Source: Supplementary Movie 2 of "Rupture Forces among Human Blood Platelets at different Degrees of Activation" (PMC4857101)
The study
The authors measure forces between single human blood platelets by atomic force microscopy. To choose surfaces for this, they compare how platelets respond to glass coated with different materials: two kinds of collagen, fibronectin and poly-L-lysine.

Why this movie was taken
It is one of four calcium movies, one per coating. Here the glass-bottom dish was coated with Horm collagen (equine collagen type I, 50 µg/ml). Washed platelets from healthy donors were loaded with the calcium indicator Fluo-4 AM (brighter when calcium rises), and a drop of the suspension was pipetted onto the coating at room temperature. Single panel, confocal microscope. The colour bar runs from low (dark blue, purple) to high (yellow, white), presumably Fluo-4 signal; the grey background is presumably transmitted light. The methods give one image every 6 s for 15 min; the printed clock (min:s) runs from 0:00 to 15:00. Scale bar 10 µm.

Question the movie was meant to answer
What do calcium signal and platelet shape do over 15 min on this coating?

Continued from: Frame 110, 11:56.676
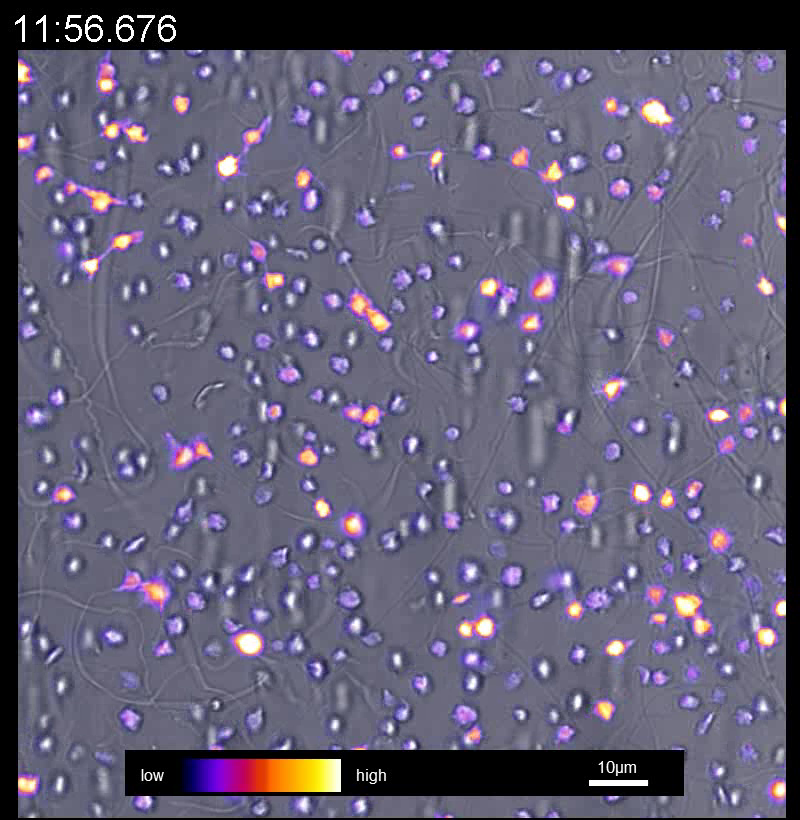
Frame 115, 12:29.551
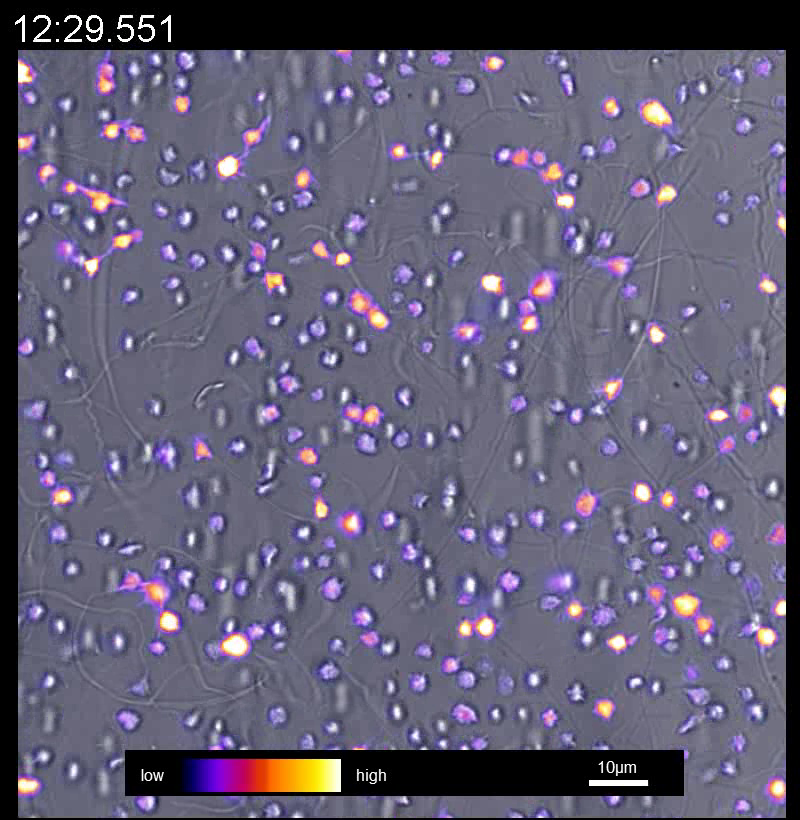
Activation is still spreading mainly as staggered, local events. Above the long-bright central-left pair, one low-signal platelet jumps to saturation by 12:03, and a low neighbour about 4 µm away follows by 12:22. At lower left, one platelet flares at 12:03, fades to an intermediate level at 12:09–12:16 and is low by 12:22, just as another about 5 µm away saturates and stays high. ADP or thromboxane released by the first cell could explain these delays of about 20 s, though independent thresholds remain possible.

Some responses fail to last. A platelet beside a bright cell just left of centre reaches only an intermediate level at 12:09–12:16, then subsides, probably through pumping. Farther left, one of a touching pair, stretched and bright until 11:56, loses signal by 12:03 and separates by 2–3 µm, perhaps as its contact loosens.

Near the upper-right fibres, two intermediate platelets saturate, one by 12:09 and one by 12:22; the second ends about 2 µm away, consistent with contraction against collagen. The rounded lower-left platelet also moves about 2 µm while saturated, supporting incomplete anchoring.

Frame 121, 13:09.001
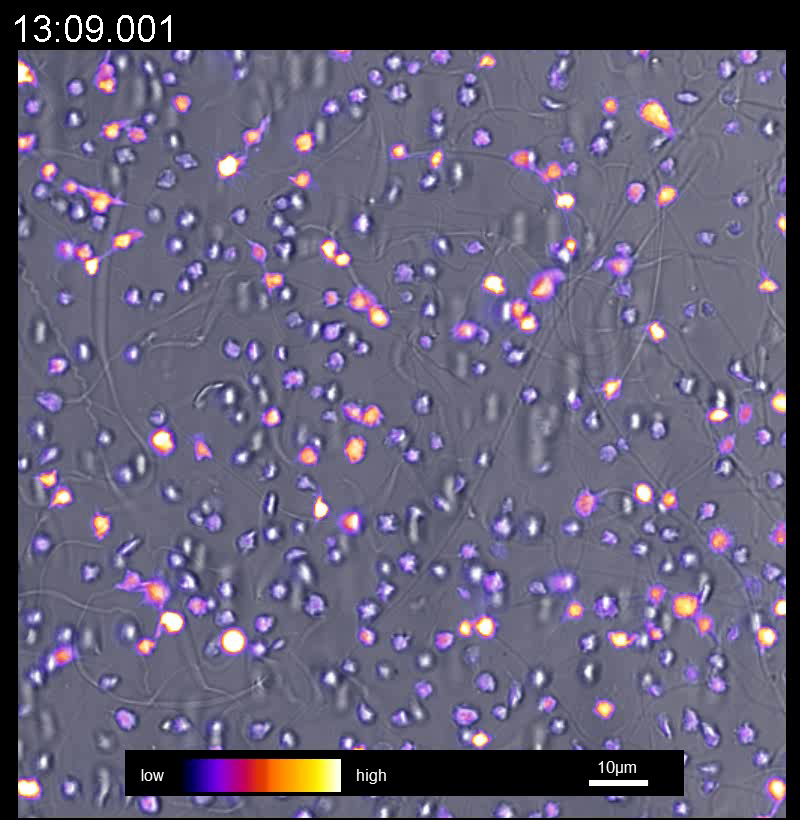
Platelets are still crossing the calcium threshold, and several show how unsteady the first rise can be. Just below a touching pair left of centre, a low-signal platelet saturates at 12:49, drops to an intermediate level and shifts about 2 µm from the pair by 12:55, then surges again by 13:02. Store release was probably checked by pumps before further release or entry took over. To its upper left, another builds more gradually, saturating at 13:02. By contrast, a lower platelet flares at 12:36, holds until about 13:02 and has largely faded by 13:09.

Two platelets beside saturated cells fire for a second time at 12:42: the lower-left one that flared at 12:03, and one at far left that had flared at 12:09 and dimmed. ADP or thromboxane from their neighbours could help, but so could their own store cycle. A fresh recruit at left rises at 12:42 about 7 µm or more from any saturated cell, so collagen signalling may suffice.

The bright lower-left platelet changes from oval to smooth and round, about 4 µm across. This reopens the possibility of ballooning that I had considered less likely, although saturation blurs its true edge. Near the top right, a high-calcium platelet instead tapers into a tail, probably tethered and pulling, so similar calcium can accompany different shapes.

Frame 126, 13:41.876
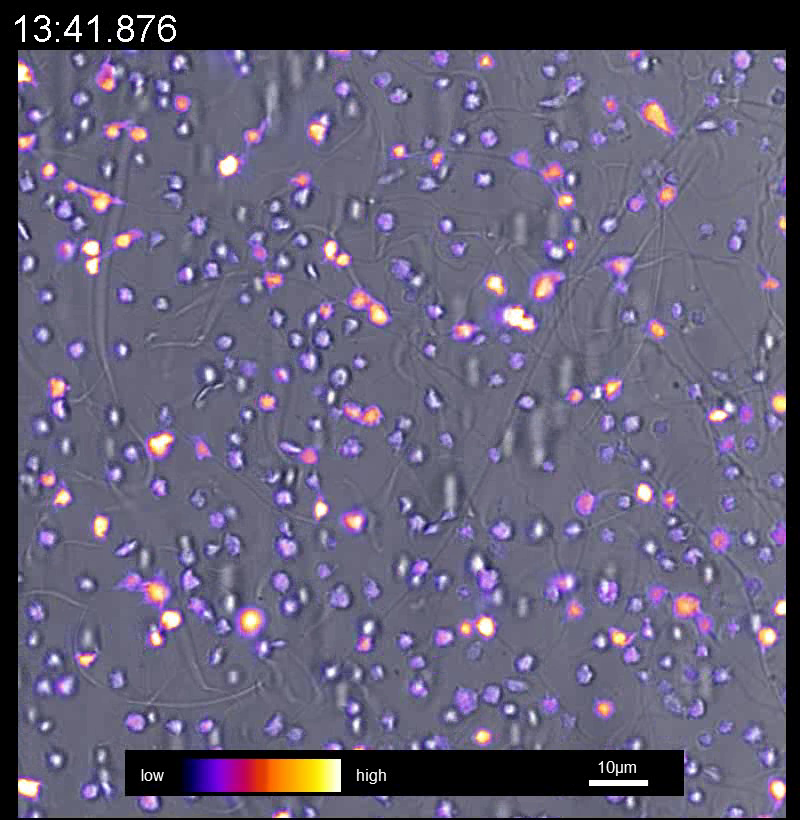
The platelets show that losing high calcium does not promptly undo shape change. The one just below the touching pair left of centre, which surged at 12:49 and again at 13:02, drops from 13:15 and is low by 13:28, yet its outline is clearly spiky through 13:41. Pumps have probably cleared its calcium, while Rho-kinase signalling and assembled actin could maintain its form.

Others still gain signal near active cells. At upper left, an intermediate platelet saturates by 13:28 close beside a bright one. Near the centre, both members of a touching pair are saturated by 13:28 and remain so, fitting sustained entry, perhaps with ADP or thromboxane helping. Farther left, a saturated platelet extends a blunt lobe by 13:22, so remodelling continues.

The round lower-left platelet dims by 13:22, rebrightens by 13:35 within a soft halo and drifts about 5 µm. It is probably loosely attached above the focal plane, so defocus could explain both dimming and apparent size; ballooning remains unproven.

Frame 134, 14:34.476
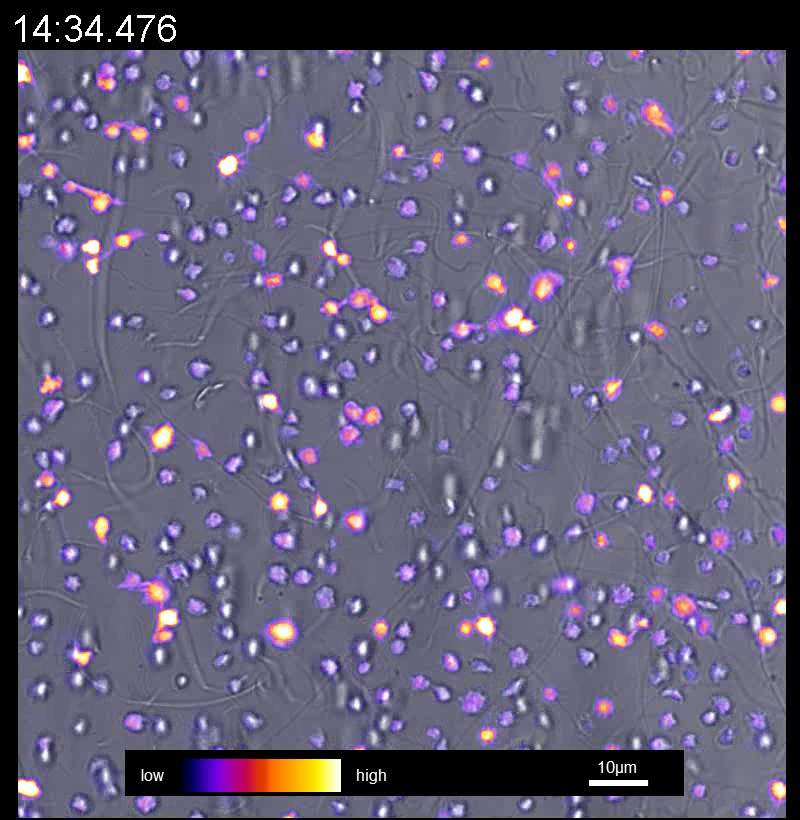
Platelets continue to cross the calcium threshold, and one goes on firing in bursts. The spiky platelet below the touching pair, low since 13:28, saturates for a third time at 13:48, falls to an intermediate level by 14:01 and partly flares again at 14:21. It ends about 2 µm nearer, against the pair, probably through contraction or growing contact. Surges at 12:49, 13:02 and 13:48 suggest cycles of store release, clearance and refilling, with entry never quite holding the level. Another platelet, about 13 µm away beside a bright pointed one, also rises at 13:48 but stays high. ADP or thromboxane could have triggered both; at that distance, and with one cell already cycling, chance timing is more likely.

Partial activation can also escalate. Left of the pair, an intermediate platelet dims slightly until 14:08, then saturates at 14:14 and holds, suggesting renewed release and entry. A newcomer left of the saturated lower-central pair is bright by 14:21.

The round lower-left platelet drifts about 5 µm, dims into a halo, rebrightens by 14:14 and looks oval by 14:34. This supports loose attachment and changing focus or orientation more than stable ballooning.

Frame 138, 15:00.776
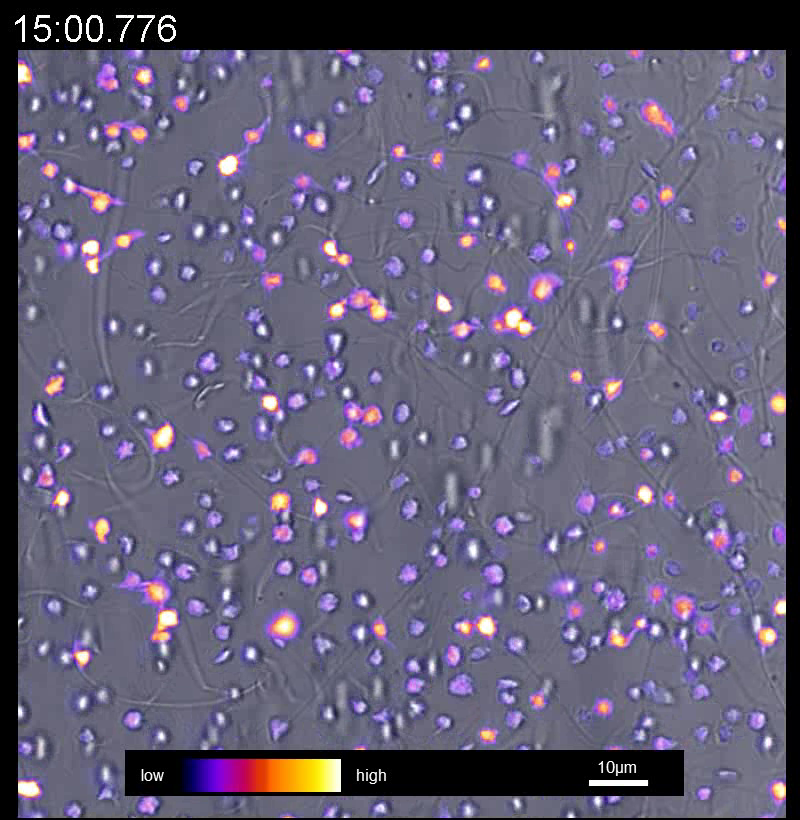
At 15 min the platelets are still crossing into high calcium asynchronously. One just right of the saturated central-left cluster jumps from a low level to saturation by 14:41 and holds, suggesting sustained entry. One at right rises at the same step, another near a bright pointed platelet by 15:00. Others lose signal, including a saturated platelet and one below it at far right, as pumps probably regain ground.

Shape change continues too. An already bright platelet in the lower centre grows a thin tail by 14:41 that persists, either an actin-driven process or a tether left as the body contracts. The round lower-left platelet turns from oval to round and back to a haloed oval, favouring changing focus or orientation over ballooning.

Overall, a growing, scattered minority, from about six platelets at the start to about 70 now, shows strong calcium signals, many lasting for minutes and some firing repeatedly. Collagen signalling through GPVI is the likely driver, but nothing in this movie isolates it from contact, preparation or released agonists. Most platelets in view stay low, many of them spiky, so adhesion and shape change do not require a sustained surge.

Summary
Platelets settle onto a collagen mesh, and a growing minority switch on strong calcium signals, each after its own delay. From other work, collagen clusters GPVI, IP3 releases stored calcium, and Orai1 entry sustains it while pumps remove it. At 0:00 about six platelets are bright and many are still suspended. From about 1:19, individual platelets jump from low Fluo-4 to saturation, often within one or two images (6.6 s each), which suggests a threshold. About 27 are clearly high at 7:00, about 65 at 12:29 and about 70 at 15:00, although arrivals also raise the total. Some signals last for minutes, probably through calcium entry. Others fade within seconds or repeat in the same cell: one left of centre at 8:59, 9:18 and 9:51, and one below the central pair at 12:49, 13:02 and 13:48. Many high-calcium platelets become angular, stretched or tailed, consistent with actomyosin pulling against anchors. Most platelets remain low, including spiky ones. The round lower-left platelet after 11:17 is better explained by loose attachment and changing focus than by ballooning. The focus is reset about every 79 s (7:53, 9:12, 10:31, 11:50, 13:09, 14:27), so single steps at those times need caution.

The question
On Horm collagen, strong calcium signals appear asynchronously in a growing minority, and platelets become spiky, angular or elongated. The frames at 0:00, 7:00, 10:31 and 15:00 show this well. The movie answers partly. Calcium timing is clear within individual cells, but saturation hides peaks, and single-wavelength dye gives no absolute levels. Shape is less clear because platelets are small, focus changes and new cells keep arriving. High calcium often accompanies remodelling (upper-left group, 7:00 to 10:31), yet low-calcium platelets are also spiky, so the movie does not show that calcium causes shape change. The study's other three movies give context. On poly-L-lysine far more platelets light up, over 50 by 1:58 and about 160 by 11:17, while on fibronectin and collagen G no more than about eight are bright at any time sampled. Horm collagen is therefore intermediate, and GPVI contact with collagen is not required for a strong rise on every coating. With one movie per coating and unknown display scaling, this ranking is tentative.

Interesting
1. Platelets often light up beside active ones (4:29–5:41, 10:24–10:31). Released ADP or thromboxane could recruit them, but shared collagen or chance could too. Across the movie, about 29% of new bright platelets lie within 7 µm of an active one against about 21% expected from the low cells present, and the excess depends on how cells are counted. Confidence is low. Repeat the timing test with full tracking, then add apyrase, P2Y12 blockers or aspirin.

2. Shape and calcium separate: low-signal platelets are spiky, and one keeps its spikes when calcium falls between surges (13:15–13:41), then fires again at 13:48. Rho-kinase and stable actin could maintain form. I am fairly sure of the separation, unsure of the mechanism. Use a ratiometric indicator, BAPTA loading and Rho-kinase inhibition with actin imaging.

3. Thin strands link some bright platelets, and one member moves toward its partner (near the top centre, 7:00–8:13). That strand is visible in transmitted light from 0:00, before the cells arrive, so it is probably a collagen fibre; a Fluo-4-bearing process appears along it later. At upper left, by contrast, Fluo-4-bearing processes stretch from the platelets themselves. Whether they pull on the fibre is uncertain. Label membrane and collagen together, cut strands by laser, and inhibit myosin.

